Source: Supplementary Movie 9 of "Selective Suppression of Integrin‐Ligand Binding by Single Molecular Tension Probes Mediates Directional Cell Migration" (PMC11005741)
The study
The authors plate mouse embryonic fibroblasts (MEFs) on fibronectin-coated surfaces, vary the force that single integrin-ligand bonds can bear using molecular tension probes, and examine cell adhesion, focal adhesion kinase (FAK) phosphorylation and migration. They also film cells on gels of different stiffness for comparison.

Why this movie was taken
It is the gel-stiffness part, without tension probes. MEFs sit unconfined on polyacrylamide gels coated with the same fibronectin concentration. Eight panels: columns from left to right are 3.14, 8.44, 19.6 and 34.4 kPa; the top row is control, the bottom row is treated with PF573228 (10 µM), an inhibitor of FAK phosphorylation at Tyr397. Images are greyscale with no fluorescent marker. Coloured lines are cell trajectories, one colour per stiffness (green, blue, orange-red, black); they are already drawn in full in the first frame, so they do not show where the cell is at that time. Images every 10 min for 6 h; clock in minutes. Scale bars 50 µm.

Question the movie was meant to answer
How do the cells behave and move over 6 h on gels of each stiffness, with and without the inhibitor?

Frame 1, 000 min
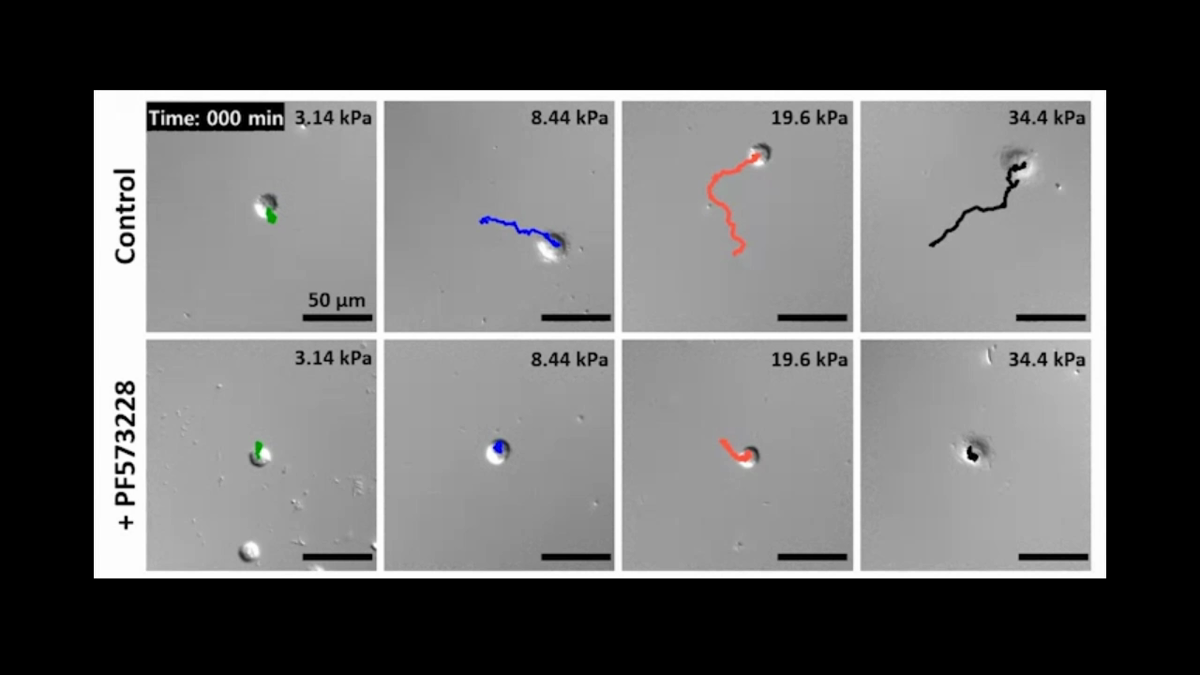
Each fibroblast here is a mechanical sensor standing on fibronectin. Its integrins bind the ligand and couple through talin and vinculin to actin, and myosin pulls on that linkage. In other work, a stiff gel resists the pull, so force builds quickly, adhesions mature and FAK autophosphorylates at Tyr397, recruiting Src and promoting Rac-driven protrusion and adhesion turnover. A soft gel yields, and adhesions tend to stay small. Because fibronectin concentration is the same on all gels, the experiment varies mainly resistance to pulling, and PF573228 asks whether FAK signalling is needed to turn that resistance into movement.

At time zero most cells are still compact and rounded, about 15–20 µm across, with the steep shading of a tall body, so they have probably settled recently and formed few strong adhesions. The cells on 34.4 kPa, treated as well as control, already have a flatter, diffuse margin, which suggests that early spreading can begin despite the inhibitor; the 8.44 kPa control also looks partly spread. No cell shows a clear front and rear yet. The pre-drawn tracks foretell long paths for controls at 8.44 kPa and above and confined ones for most treated cells, but the movement itself has yet to be seen.

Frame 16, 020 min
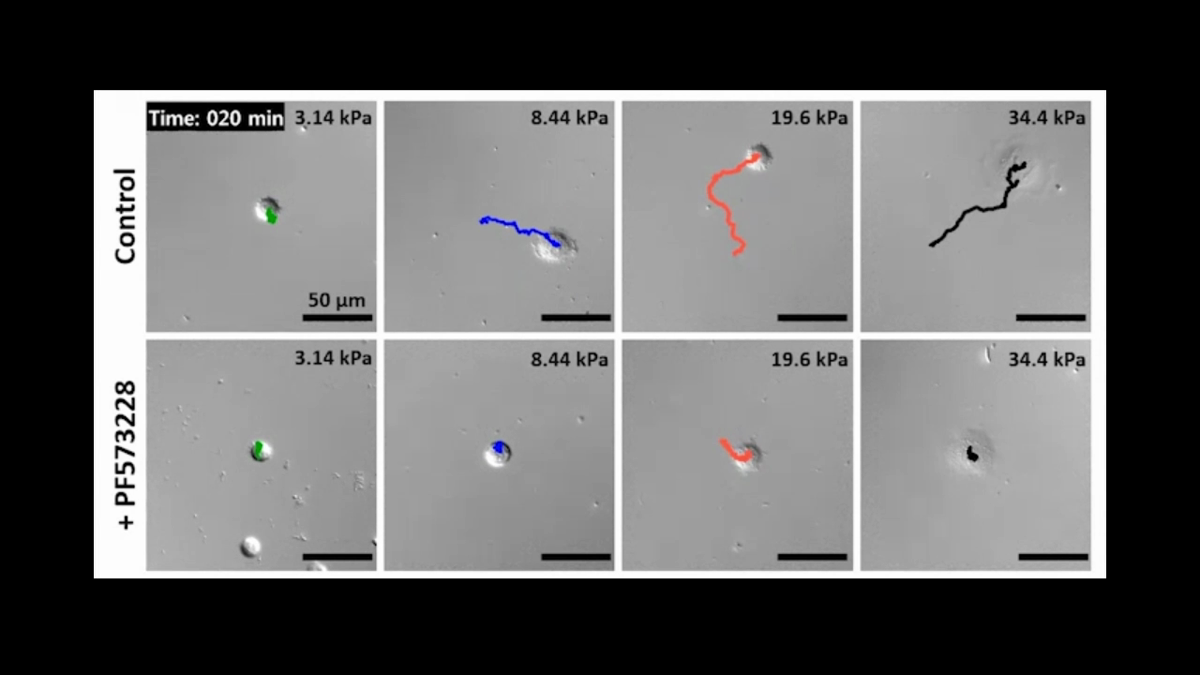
The fibroblasts are converting attachment into spreading, but none is clearly travelling yet. On 34.4 kPa the control flattens from a tall body into a thin, roughly circular sheet about 50 µm across with a faint concentric rim, losing its steep shading, so it probably pushes actin-driven lamellipodia out on all sides as new integrin bonds hold the edge down. The 8.44 kPa control widens with a ruffled, uneven margin, while the 19.6 kPa control has only begun to roughen at its edge, so spreading does not rank strictly by stiffness among these single cells.

Under PF573228, the 34.4 kPa cell also becomes a thin disc, about 40 µm across, and the 19.6 kPa cell starts to flatten. Strong FAK signalling therefore seems dispensable for this early step. In other work, fibroblasts with kinase-dead FAK spread normally but lose polarity and directional persistence, whereas cells lacking the whole FAK protein also spread poorly (PMC5311912), so the kinase may matter less for spreading than the scaffold does. The treated 8.44 kPa cell and both 3.14 kPa cells remain compact, which suggests that spreading stalls where the gel yields, perhaps sooner when FAK is inhibited.

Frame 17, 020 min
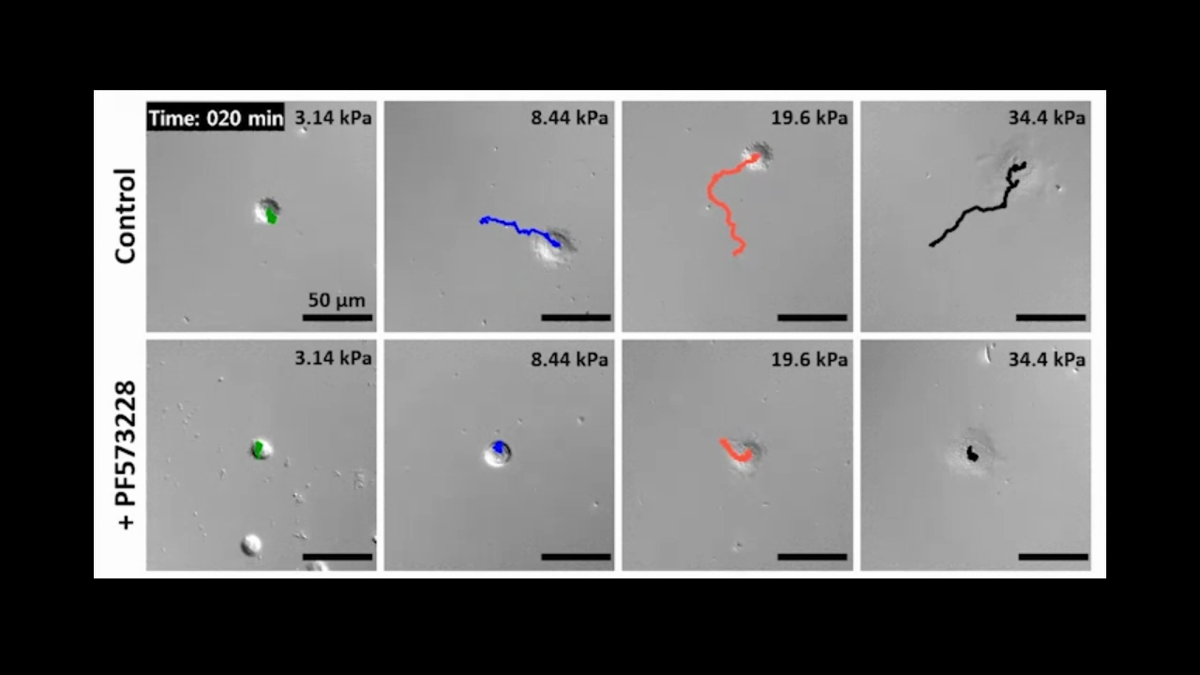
The fibroblasts are still spreading in place, and none has set off along its track. The clock reached 020 min before the pictures refreshed, so this change is one 10-min step. On 34.4 kPa the control's even, ringed disc breaks into uneven lobes, one of them reaching out on a single side. Probably some stretches of lamellipodium are holding on to fibronectin while others retract, which could precede choosing a front, but no lasting front is visible. The 19.6 kPa control's edge becomes rough with short spikes, and the 8.44 kPa control stays broad and ruffled.

Under PF573228, the 19.6 kPa cell loses more of its steep shading as it flattens, and the 34.4 kPa cell stays thin but puts out a first pointed corner. This supports the earlier reading that early spreading tolerates the inhibitor on stiffer gels. Both 3.14 kPa cells and the treated 8.44 kPa cell remain tall and compact, so their adhesions probably still bear too little force to hold a spreading edge, although delayed attachment could look the same.

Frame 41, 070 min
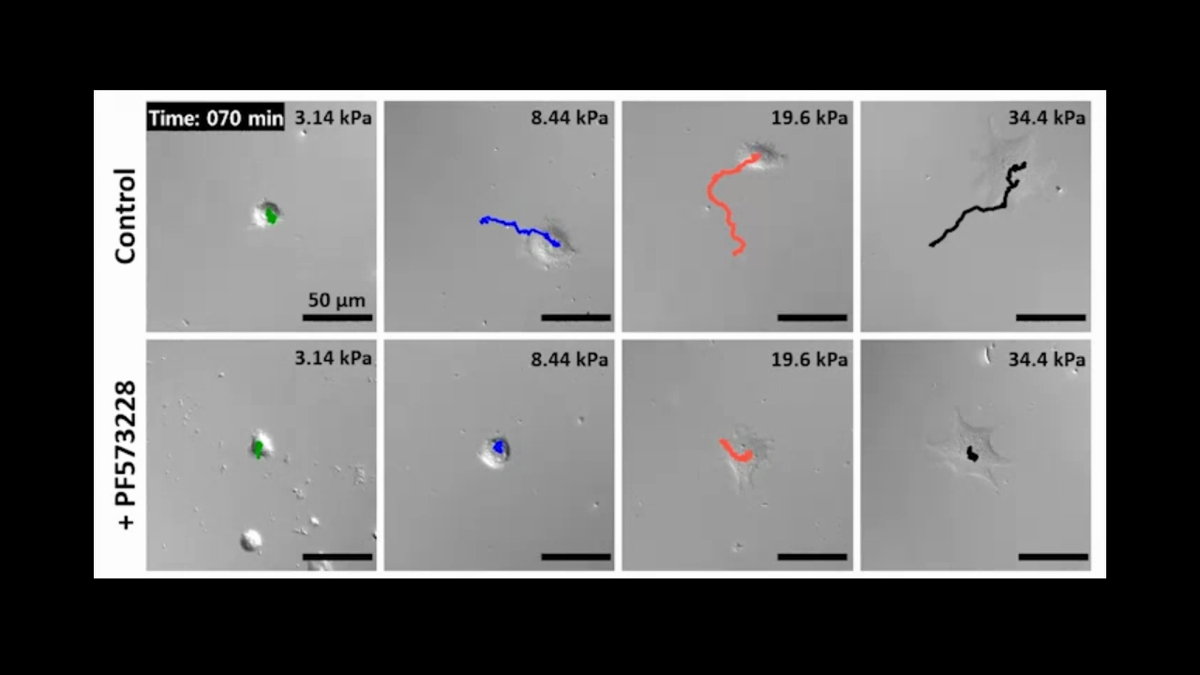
The FAK-inhibited fibroblast on 34.4 kPa is moving from spreading to pulling. Its disc first gains corners on one side, then by about 50–60 min becomes a star roughly 60 µm across, with concave edges between pointed tips. Such edges probably form where actomyosin bundles draw the membrane inward between firm adhesions, so this cell can evidently anchor and bear tension despite PF573228. The tips point in several directions and the body stays put. In other work, FAK-null cells build large, stable adhesions (PMC2270904), which could leave such a cell held on all sides, but adhesions are not visible here.

The treated 19.6 kPa cell also thins and sends out pointed extensions, while its control only widens and stays tall; the 34.4 kPa control spreads into a broad, angular sheet. On these two gels, spreading does not set the treated cells back. On 8.44 kPa it does separate them: the control pushes out a thin rim around its broad disc, whereas the treated cell has only begun to widen. On 3.14 kPa the control stays compact with short spikes, and the treated cell becomes slightly irregular, suggesting weak protrusion rather than complete stalling. No cell has clearly started migrating.

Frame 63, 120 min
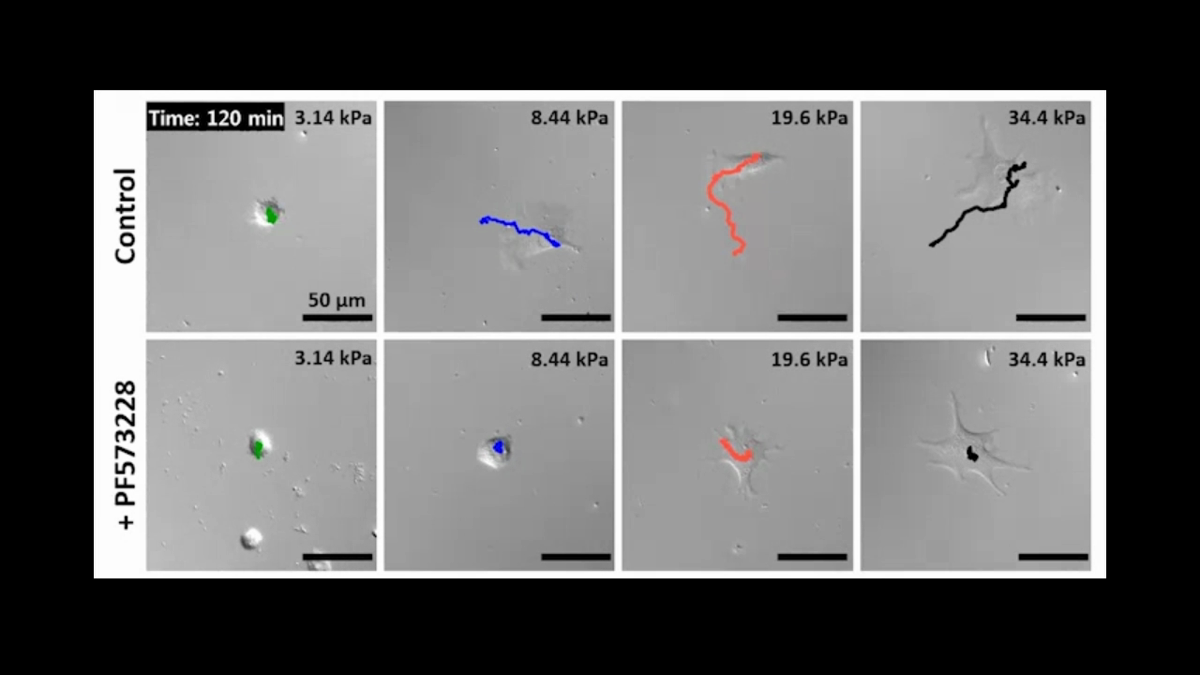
The control fibroblasts on 8.44 and 19.6 kPa are now breaking symmetry, the step that lets traction become directed movement. On 8.44 kPa the ruffled disc flattens, then from about 90 min carries a broad thin sheet on one side and a narrow tail on the other. Rac-driven actin assembly probably dominates in the sheet and myosin contraction in the tail. The sheet lies roughly on the side where the track leads, but the body has barely shifted. The 19.6 kPa control stretches from about 35 to nearly 50 µm into a spindle, and by 120 min a faint sheet opens at the end facing its track. The 34.4 kPa control draws its sheet into several arms.

Under PF573228, the 34.4 kPa star lengthens its arms to span about 80 µm while its centre stays put, supporting the earlier idea of a cell held on many sides. Its 34.4 kPa control is also multipolar, however, so this shape alone does not reveal a FAK defect.

On 3.14 kPa the control makes short, changing spikes without spreading: it probes, but probably cannot stabilise adhesions.

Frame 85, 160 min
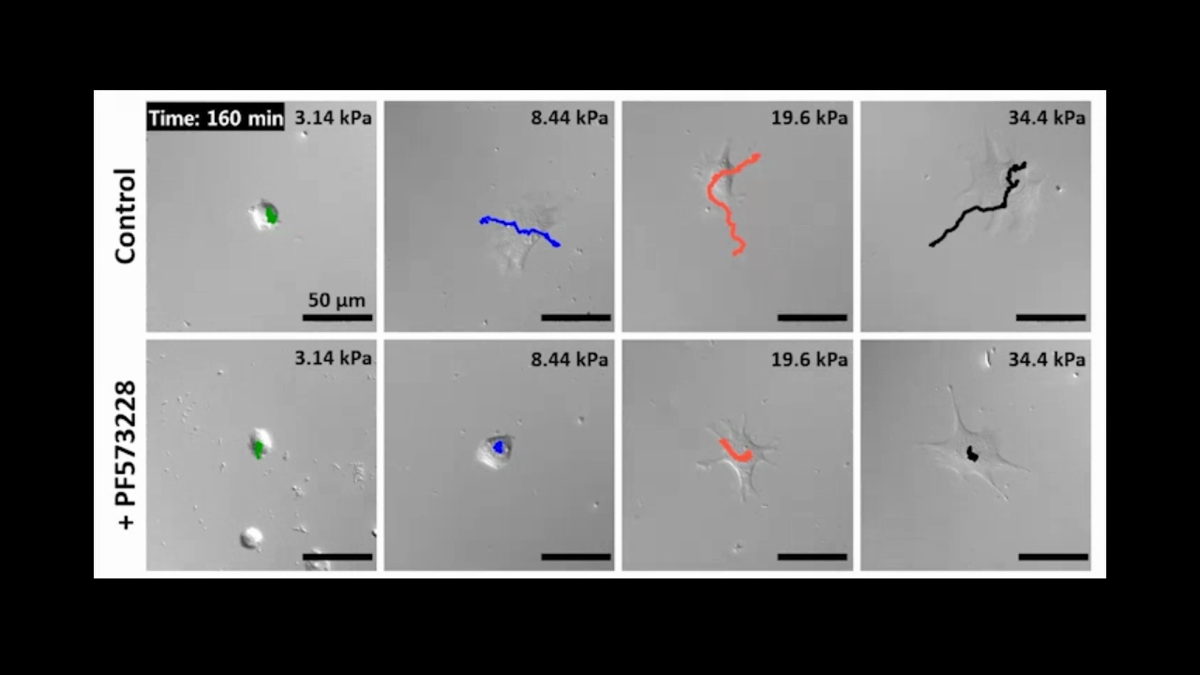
The control fibroblast on 19.6 kPa has begun true migration. Its spindle holds position until about 130 min, then over roughly 30 min the body shifts some 20 µm along the early part of its track, and the long axis swings to a new direction with fresh arms. The old axis was therefore not fixed: new anchorage probably formed on one side while older adhesions let go. The 8.44 kPa control loses its narrow tail and draws in the trailing edge beside it, moving by roughly 10 µm toward its track's end, while jagged lobes still spread on both flanks of the track. This is what would be expected if myosin pulls the rear free before one lobe has won. The 34.4 kPa control remains spread and multipolar.

Under PF573228, the 34.4 kPa cell keeps nearly the same tips, with some arms slightly longer and the centre unmoved. The 19.6 kPa cell sharpens into a many-armed star, also in place. Protrusion evidently continues, so the contrast with the 8.44 and 19.6 kPa controls fits poor release or polarisation, though which one is not visible. On 3.14 kPa the control's spikes shorten and shift, leaving it rounder, which supports unstable anchorage.

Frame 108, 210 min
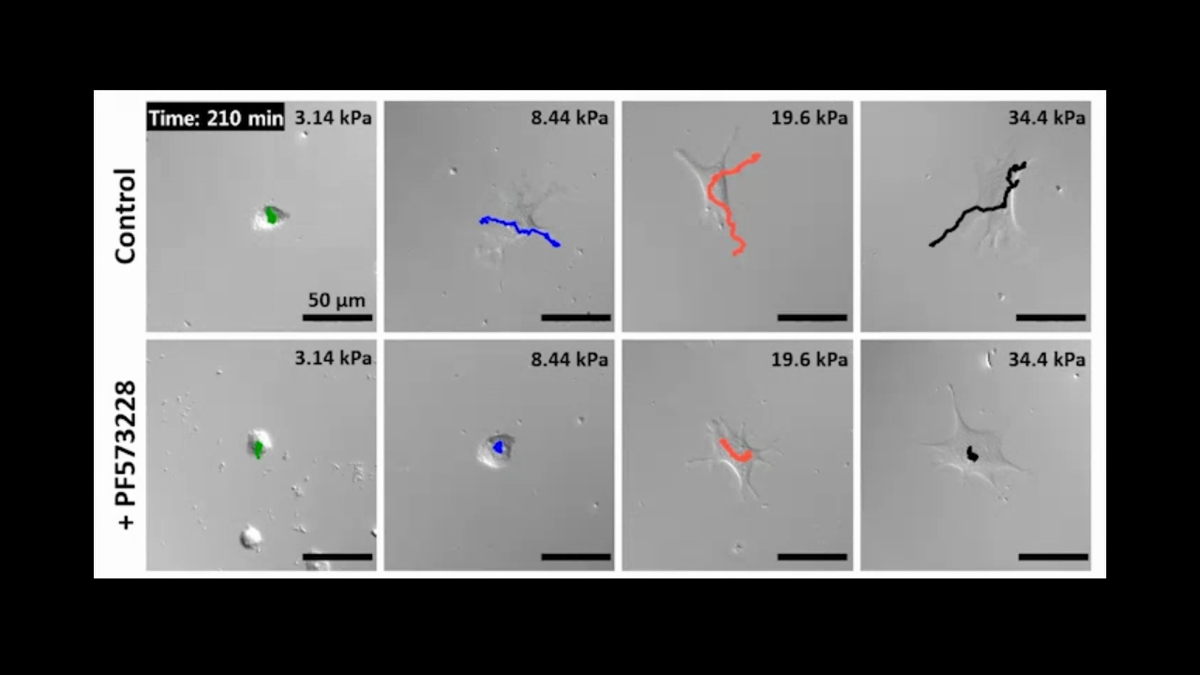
The control fibroblasts on the stiffer gels are now reorganising tension between competing protrusions. On 19.6 kPa the spiky body opens into a three-armed form about 70 µm long, with smooth concave edges between the arms. Contractile actin bundles probably span firm anchorages there, so migration slows while the cell holds several directions. The 34.4 kPa control shows the reverse trend: its upper arms thin, one flank is drawn into a taut, concave edge by about 170–180 min, and a fan spreads at the lower end. It may be polarising at last, though its body has moved little. The 8.44 kPa control is drawn out between branching arms and a fading lobe on the opposite side.

Under PF573228, the 19.6 kPa cell extends some arms and shortens others while its body creeps by only about 5 µm, so the inhibitor has not frozen its edge. The 34.4 kPa star barely changes. On 3.14 kPa the control's spikes shift around the margin and the body ends up wedge-shaped, still probing in place, while the treated cell stays compact.

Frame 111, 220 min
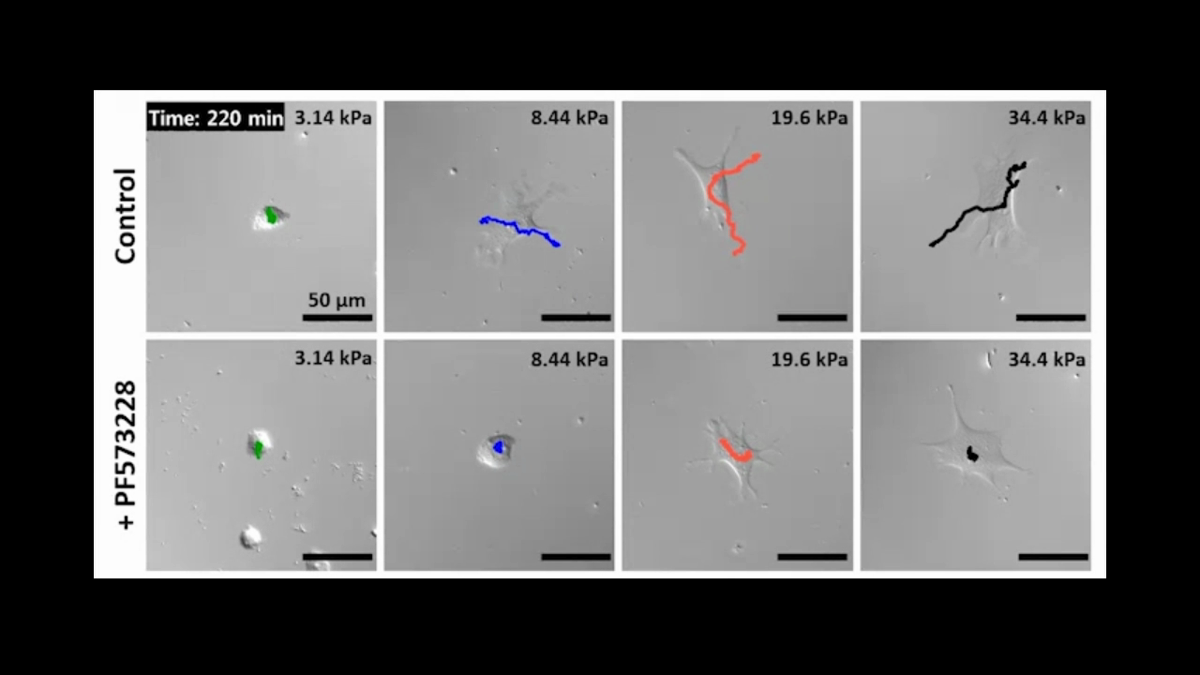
None of the eight fibroblasts visibly changes shape or position between 210 and 220 min. The 19.6 kPa control keeps its three arms and concave edges, the 34.4 kPa control its taut flank and lower fan, and both 3.14 kPa cells stay compact. Under PF573228, the 19.6 and 34.4 kPa stars keep the same tips.

A brief balance between protrusion and contraction could hold a single spread cell still. However, even the fine ruffles of the 8.44 kPa control, which normally turn over within minutes, look the same. The clock has probably advanced before the pictures refreshed, so this interval is not good evidence that the cells paused. It neither strengthens nor weakens the contrast between the shifting 8.44 and 19.6 kPa controls and the anchored, FAK-inhibited cells, and whether the 34.4 kPa control's fan becomes a true front is still open.

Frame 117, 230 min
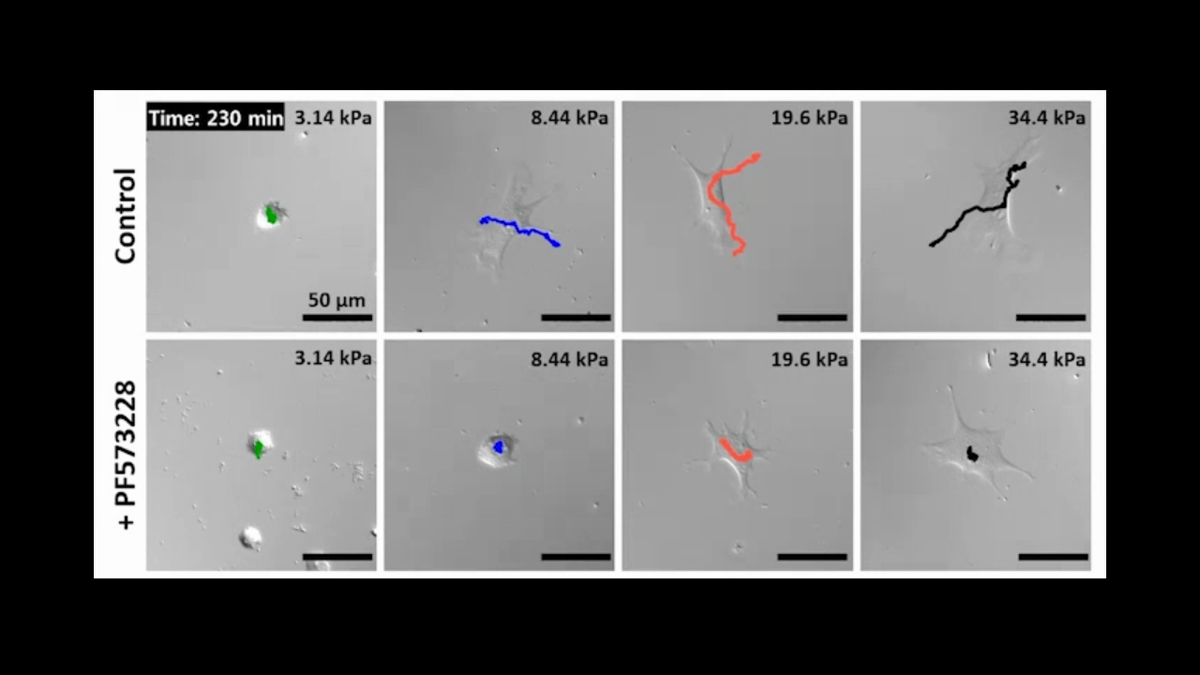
The control fibroblasts on the stiffer gels are still redistributing protrusion between competing ends rather than making a large body displacement. On 8.44 kPa one of the branching upper arms widens into a longer thin sheet while another stays as a narrow arm, and a concave edge sharpens along the trailing side down to the opposite lobe. Actin assembly probably fills in between anchored arms as contraction draws in the other side. On 19.6 kPa one upper arm shortens by roughly 10 µm as the lower end extends, fitting release at one anchorage and protrusion at another. On 34.4 kPa a thin, pointed sheet reappears at the upper end while the lower fan persists, weakening the idea that this cell was polarising downward; the taut flank between them advances only about 2 µm.

Under PF573228, the 19.6 kPa cell shortens several arms without its centre clearly moving, so it can withdraw some protrusions; poor polarisation may matter as much as poor release. The 34.4 kPa star keeps its tips. On 3.14 kPa the control rounds up again with small spikes on one flank, still probing without stable spreading.

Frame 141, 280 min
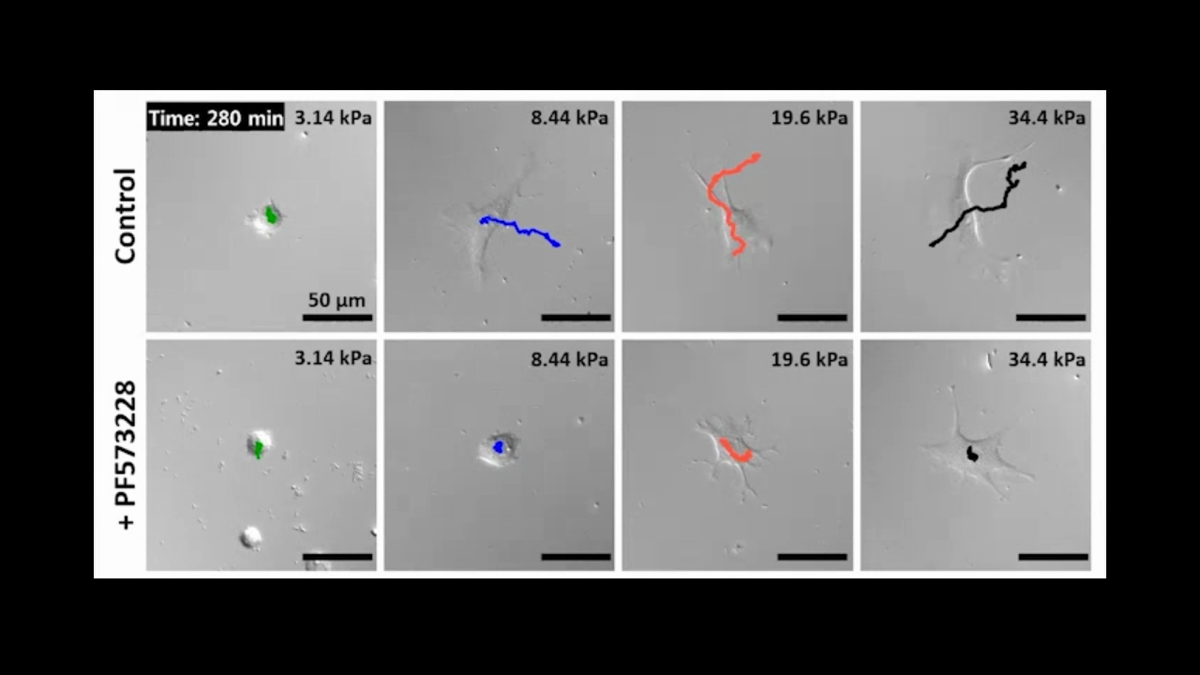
The control fibroblasts on 8.44 kPa and above now turn their tug-of-war into displacement, by letting go on one side. On 34.4 kPa the taut concave flank sweeps inward by about 30 µm, mostly after 250 min, leaving the upper arm stretched thin behind it while a faint sheet spreads on the opposite side. That flank is therefore the rear, which corrects my earlier expectation that the lower fan would lead. Myosin probably hauls it in once adhesions there release. On 19.6 kPa the upper arms thin, a sheet opens on one side, and the body moves roughly 25 µm down its track as the sheet shifts to the lower flank. The 8.44 kPa control gathers its body toward one end of its track, still tethered by two arms.

Under PF573228, the 19.6 kPa cell extends and branches its arms with little net movement, so protrusion without a dominant front persists; the 34.4 kPa star holds its tips. Both 3.14 kPa cells and the treated 8.44 kPa cell stay compact.

